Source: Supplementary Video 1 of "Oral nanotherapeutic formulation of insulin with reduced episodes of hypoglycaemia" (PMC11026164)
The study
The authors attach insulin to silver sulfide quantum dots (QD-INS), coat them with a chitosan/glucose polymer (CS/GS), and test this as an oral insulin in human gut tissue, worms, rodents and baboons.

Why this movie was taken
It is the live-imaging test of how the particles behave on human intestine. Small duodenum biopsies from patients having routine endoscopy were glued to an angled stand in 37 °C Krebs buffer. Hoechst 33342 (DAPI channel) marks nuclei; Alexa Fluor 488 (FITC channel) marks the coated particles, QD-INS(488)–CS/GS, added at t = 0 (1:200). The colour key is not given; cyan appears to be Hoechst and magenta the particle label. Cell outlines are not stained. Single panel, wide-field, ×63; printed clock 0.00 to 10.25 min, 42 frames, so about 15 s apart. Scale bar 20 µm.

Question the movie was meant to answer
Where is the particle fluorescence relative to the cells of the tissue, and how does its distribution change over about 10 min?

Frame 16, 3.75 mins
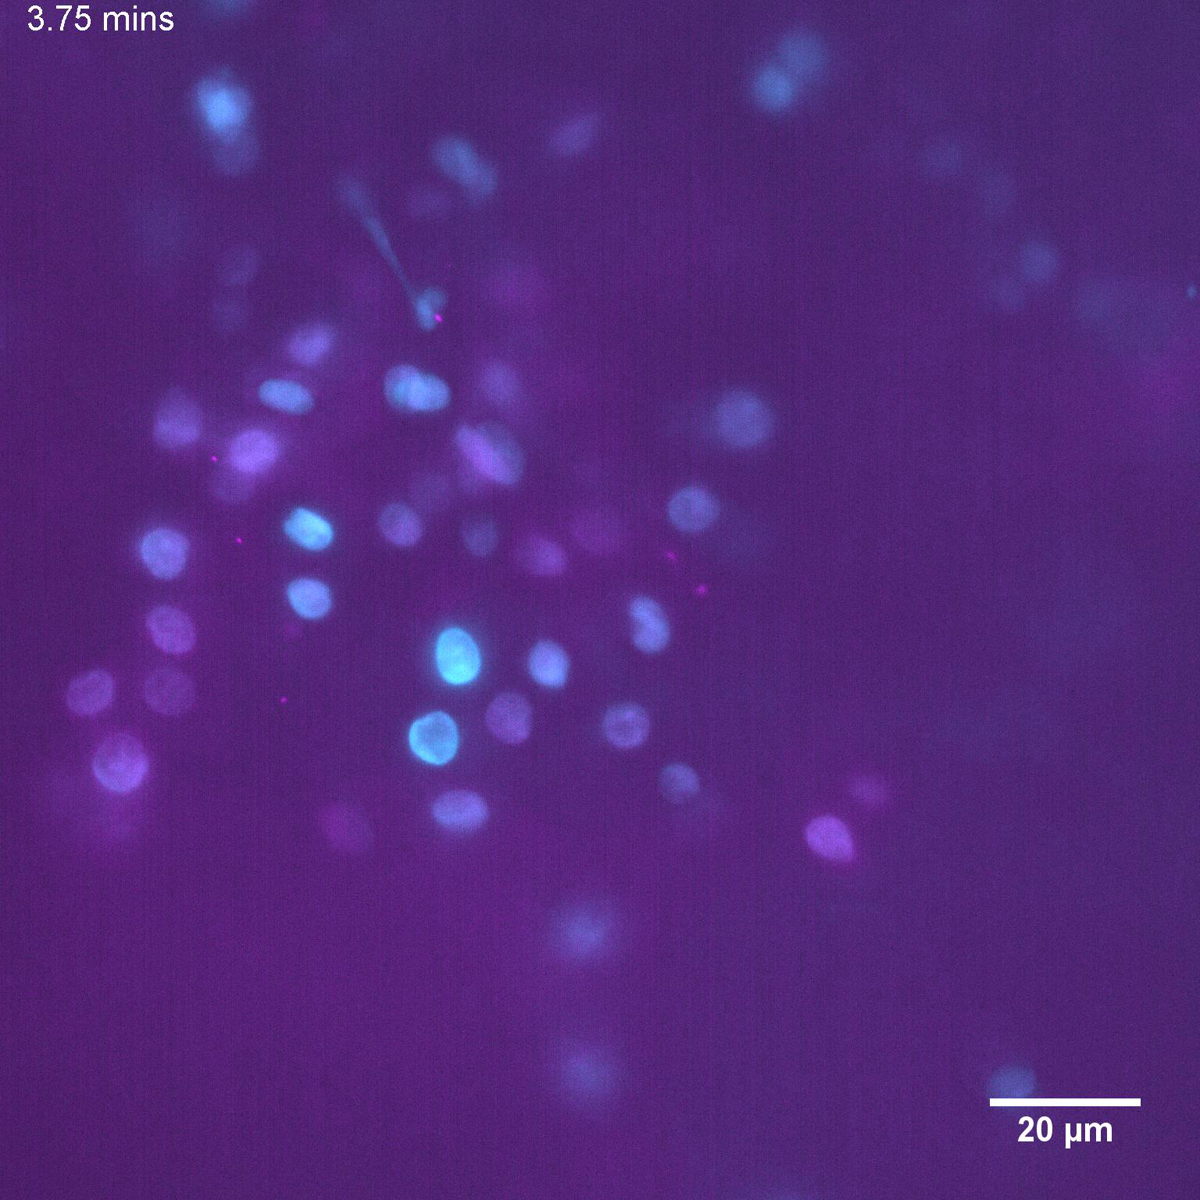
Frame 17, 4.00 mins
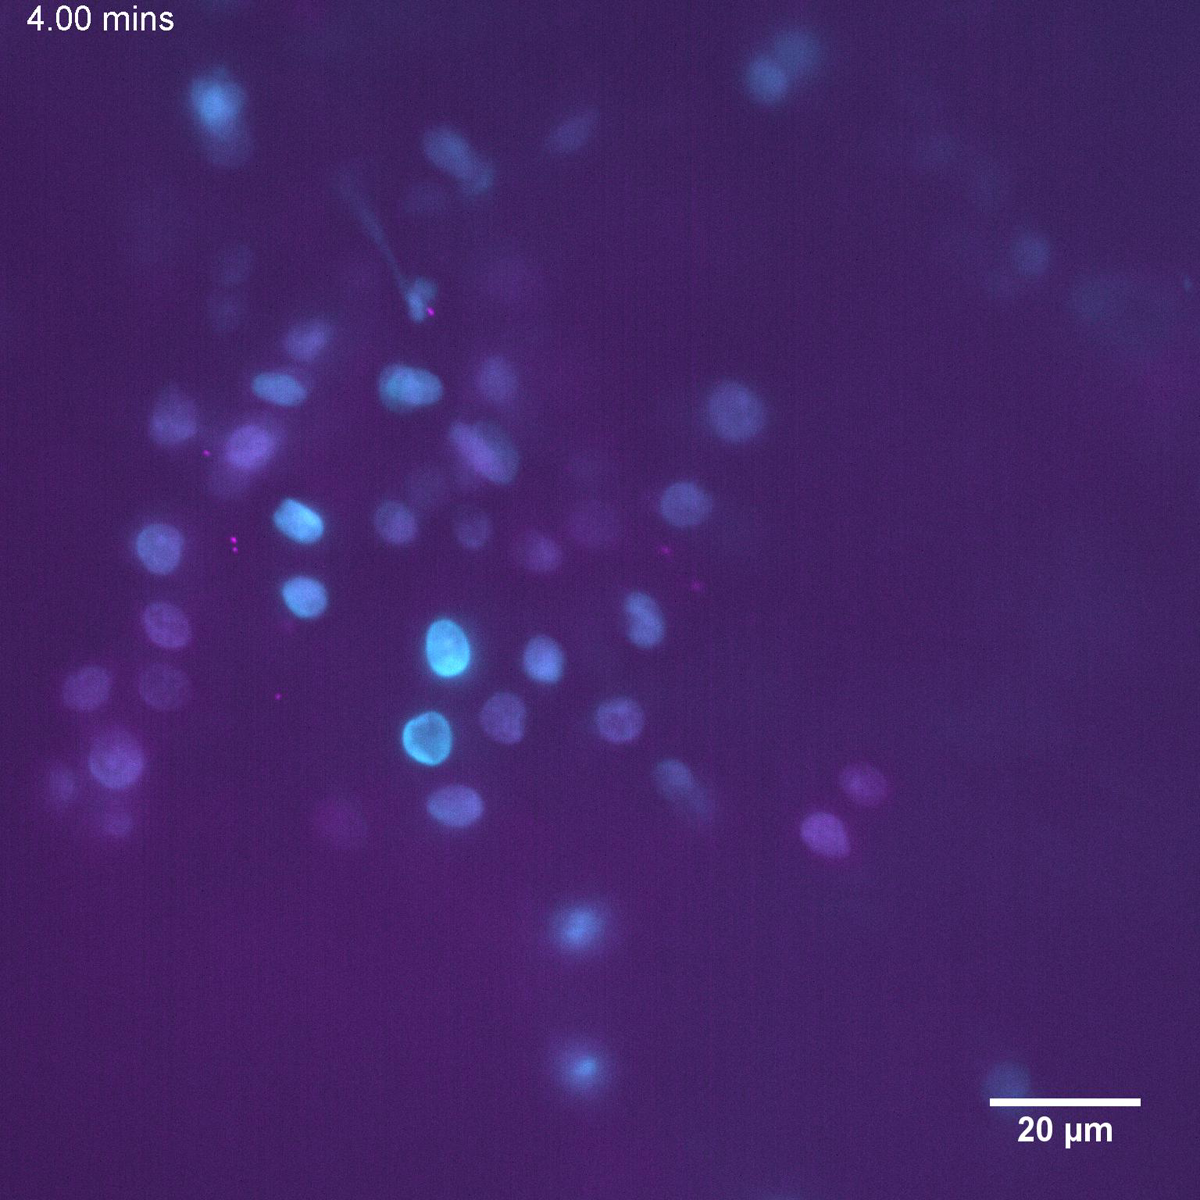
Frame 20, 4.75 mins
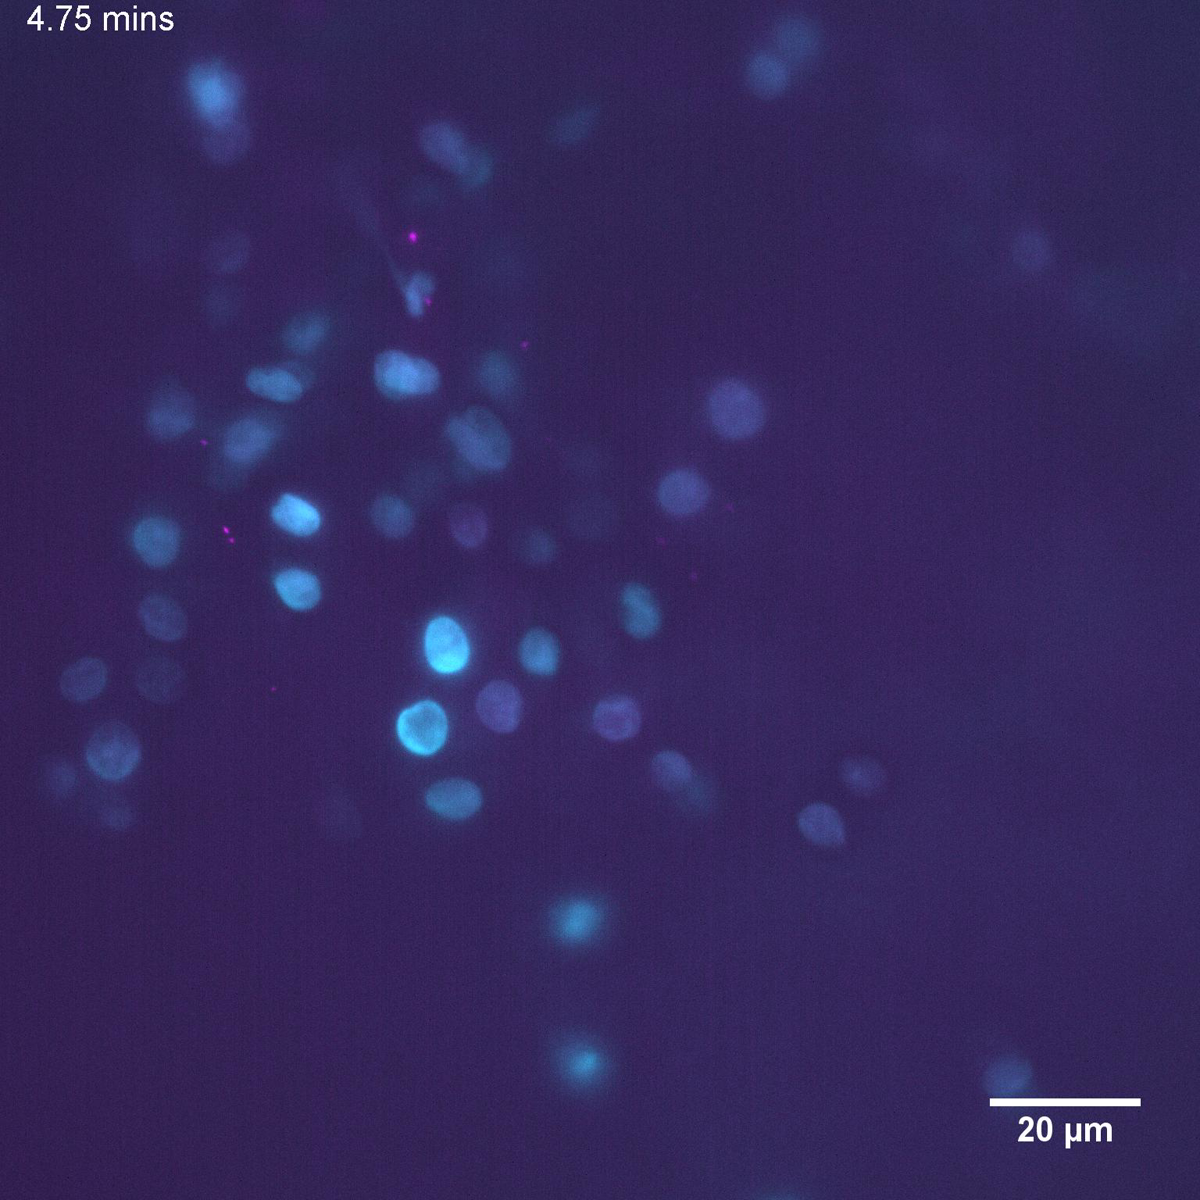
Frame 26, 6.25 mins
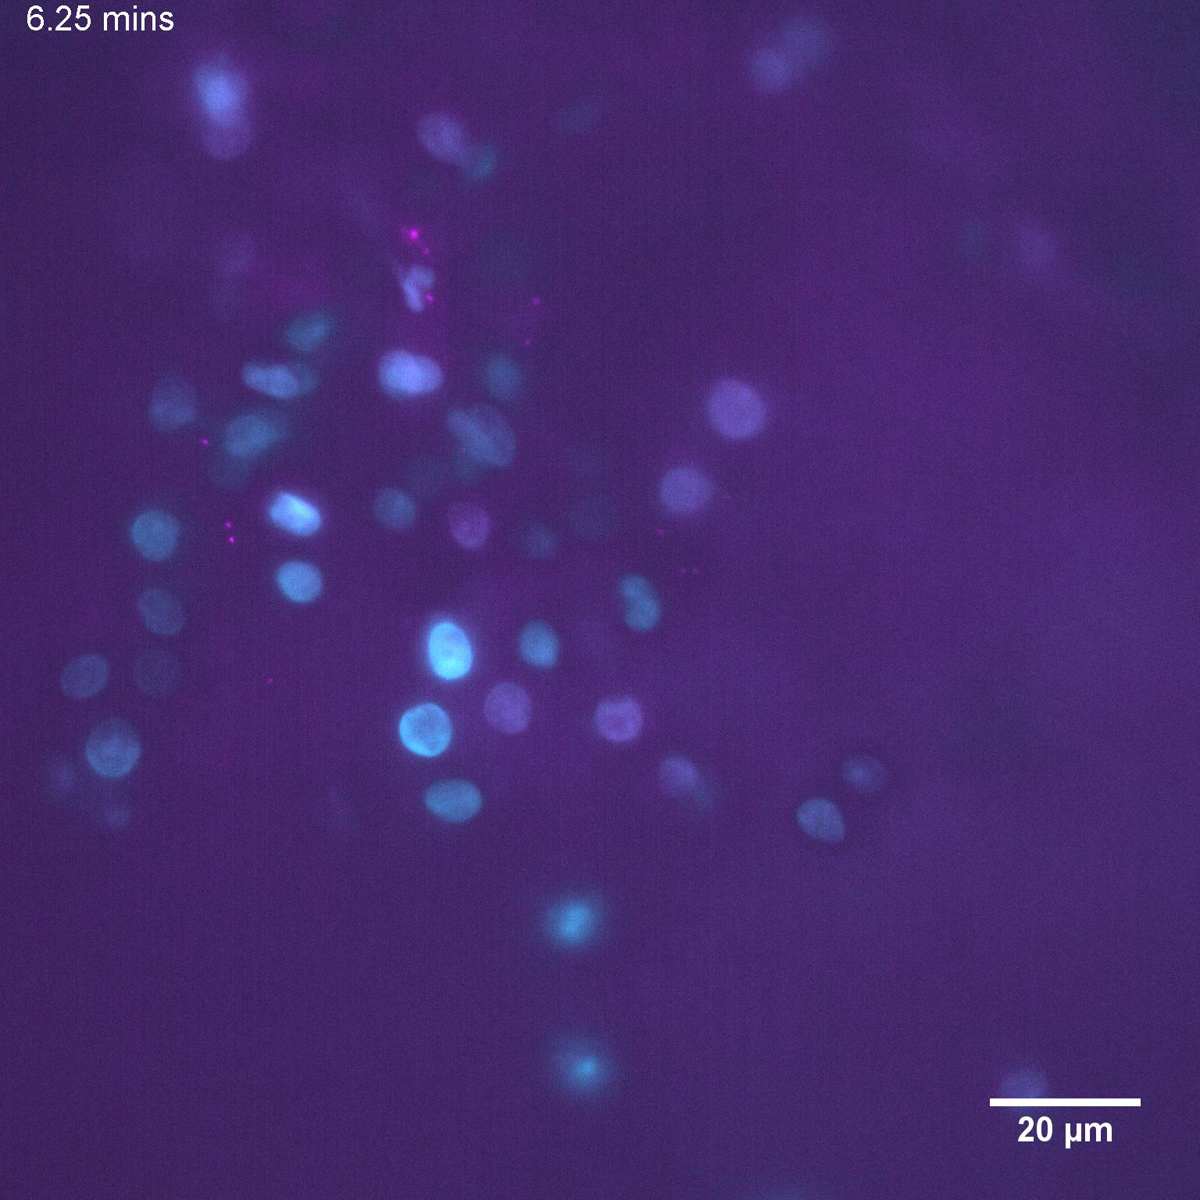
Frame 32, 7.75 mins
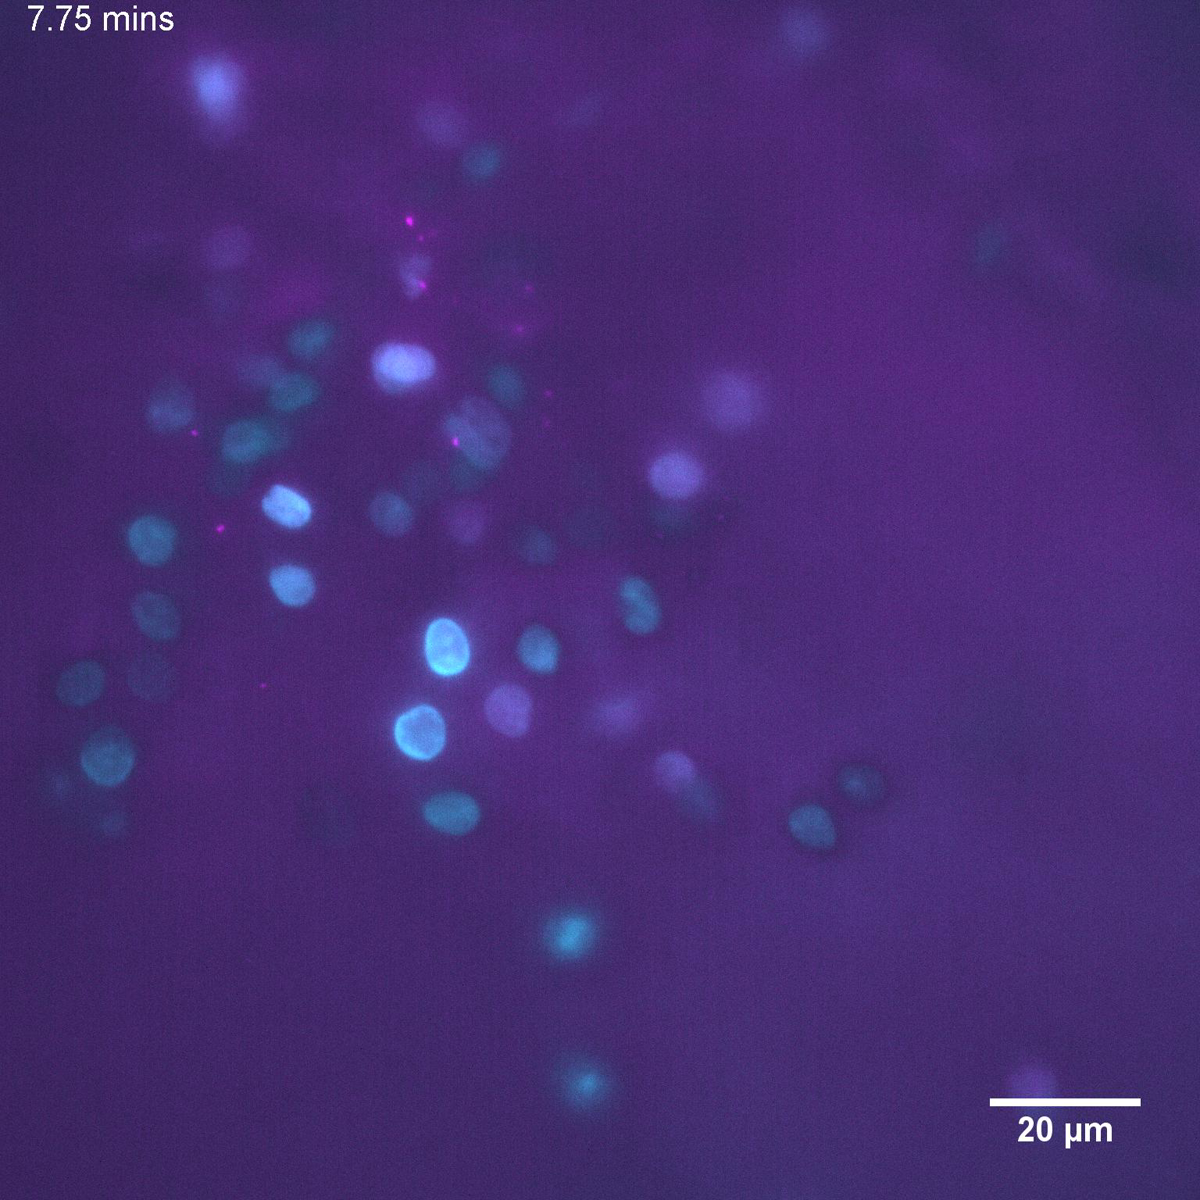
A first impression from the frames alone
Label aggregates build up around a lobed cell that carries a probable DNA strand. Seen: a strand of roughly 15-20 µm recurs (0.00, 3.75, 4.50, 8.50). A speck sits by the lobed nucleus by 2.75, another appears about 8 µm away at 4.50, and several plus diffuse label collect nearby from 5.50. The lobed nucleus also looks label-tinted late. The specks lie near the strand's base rather than coating its length. Inference: the cell may be a granulocyte releasing DNA, a dying cell, or one smeared by biopsy forceps, with polycationic particles trapped by exposed DNA or sticky debris. Immune or damage sites would then be a sink for particles, distinct from epithelial uptake.

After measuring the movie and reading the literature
Particle clumps land near a smeared-looking cell
Six of 22 bright clumps of labelled insulin particles lie within 10 µm of one lobed nucleus with a pre-existing DNA-stained tail, but none sits along the tail, that much grouping is not unusual once the choice of cell is allowed for, and no test of DNA trapping exists.

What is missing comes first: there is no DNase test, trap marker, depth stack or second movie, and only one cell has a strand. The measurement that can bear on DNA trapping came out against it.

The specks and strand are real. The strand is there at time zero, when particles are added, and keeps nearly the same length (about 14.5 µm) and angle to 8.50 min. Its visibility follows focus (0.84 correlation with nuclear sharpness). So no DNA release is seen. The lobed nucleus might be a granulocyte, or a nucleus smeared at biopsy; the movie does not tell.

There are 22 distinct late specks. Nine of ten bright ones, and 15 of 21 overall, go from background to most of their brightness within two frames; the six that do not are mostly faint. Six followed near the cell stay within about 0.2 µm of their places. This looks like clumps landing and sticking, though objects moving into focus could look similar.

Is this cell a sink? Six of 22 specks lie within 10 µm. Against chance placement in the area that has specks, this nucleus alone gives p=0.0075, but it was picked because specks were seen there. Some nucleus does as well in 29% of random placements. At 12 and 15 µm another nucleus matches or exceeds it, and a tight group sits about 40 µm away with no strand. Specks are clustered as a whole within the tissue (p=0.0005 across all nuclei), just not specifically here.

Does DNA hold them? No speck lies along the strand, and the upper ones are 3.4-6 µm to its side. Synthetic specks placed on the strand were found 11 of 11 times at modest brightness. In favour of the first reader, the base speck lies about 1 µm from the strand's line, beside the nucleus. Particles known to bind DNA traps decorate the filaments. The premise of strong positive charge also fails: zeta is a few mV at pH 7 and negative at pH 9, and the product is insoluble at pH 3-7. The late tint of the lobed nucleus is shared by neighbours.

The paper says endocytic vesicles form and are exocytosed after 8 min in this video, presumably these specks. Nearly all begin earlier, which fits that account poorly. Fig. 3 stops at 4 min.

I favour preformed clumps sticking to the tissue surface at several places, one near a damaged cell. Where they sit in depth, and what holds them, is untested. The nearest work opened, PMC6176021, shows genuine particle-DNA co-aggregates; what remains here is a description of one cell.

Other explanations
1. Sticky debris, mucus or membrane at this cell captures clumps. FOR: 6 of 22 within 10 µm, p=0.0075 for this nucleus. AGAINST: p=0.29 once any nucleus is allowed; other nuclei match or exceed it at 12-15 µm; one cell. About 15%.

2. Exposed DNA traps polycationic particles (the first reader). FOR: lobed nucleus, Hoechst strand, one base speck about 1 µm from its line. AGAINST: 0 specks along 14 µm of strand with 11 of 11 detection control; strand unchanged since 0.00; zeta a few mV at pH 7, negative at 9. DNase and trap markers not tested. About 5%.

3. Endocytic vesicles forming (authors, "after 8 min"). FOR: specks fixed relative to nuclei. AGAINST: nearly all tracks start before 8 min, the base speck by 2.25 min; bright ones appear abruptly. Vesicles moving into focus not excluded. About 12%.

4. Focus or compression artefact. AGAINST for specks: they persist at fixed registered places through focus changes. It does explain the strand's coming and going. Under 3% for the specks.

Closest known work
Nearest opened: PMC6176021 (passages). Agglomerated iron oxide particles co-aggregate with neutrophil DNA. Same: particle agglomerates and Hoechst-positive fibres. Differs: fibres surround the particles, elastase/citH3 stained, hours and often magnets; here the strand is bare and older than the particles.

PMC5626807 (opened, passages): polysialylated beads, about 97% of signal on NET filaments; unmodified beads not specific. Here none along the strand.

PMC6191420 (opened, passages): +18 mV particles at pH 7.4 bind DNA; here only a few mV at pH 7.

PMC11026164 (source, opened): calls late vesicles; does not mention the cell.

PMC11648789, PMC11151043, PMC10099727 (search abstracts only): DNA-scavenging cationic particles; crush nuclear streaming.

Left as new: only the description of 6 of 22 specks near one tailed nucleus in a live duodenal biopsy, and their abrupt arrival before 8 min. No such report was found in 6 searches.

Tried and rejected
Chained global registration was unreliable early and split tracks; timing near the cell uses local template matching. Counts of 25 and 8 near the cell, then 23 and 7, contained duplicates; final 22 and 6. The first random-place test (0.7% at 10 µm) used the inflated count and ignored choice of site; the corrected test gives 0.29 within the speck area. Speck brightness did not correlate significantly with nucleus sharpness or strand contrast, so it gives no depth. A special label tint of the lobed nucleus was rejected. Fragments beside the nucleus in frame 1 were not interpreted.

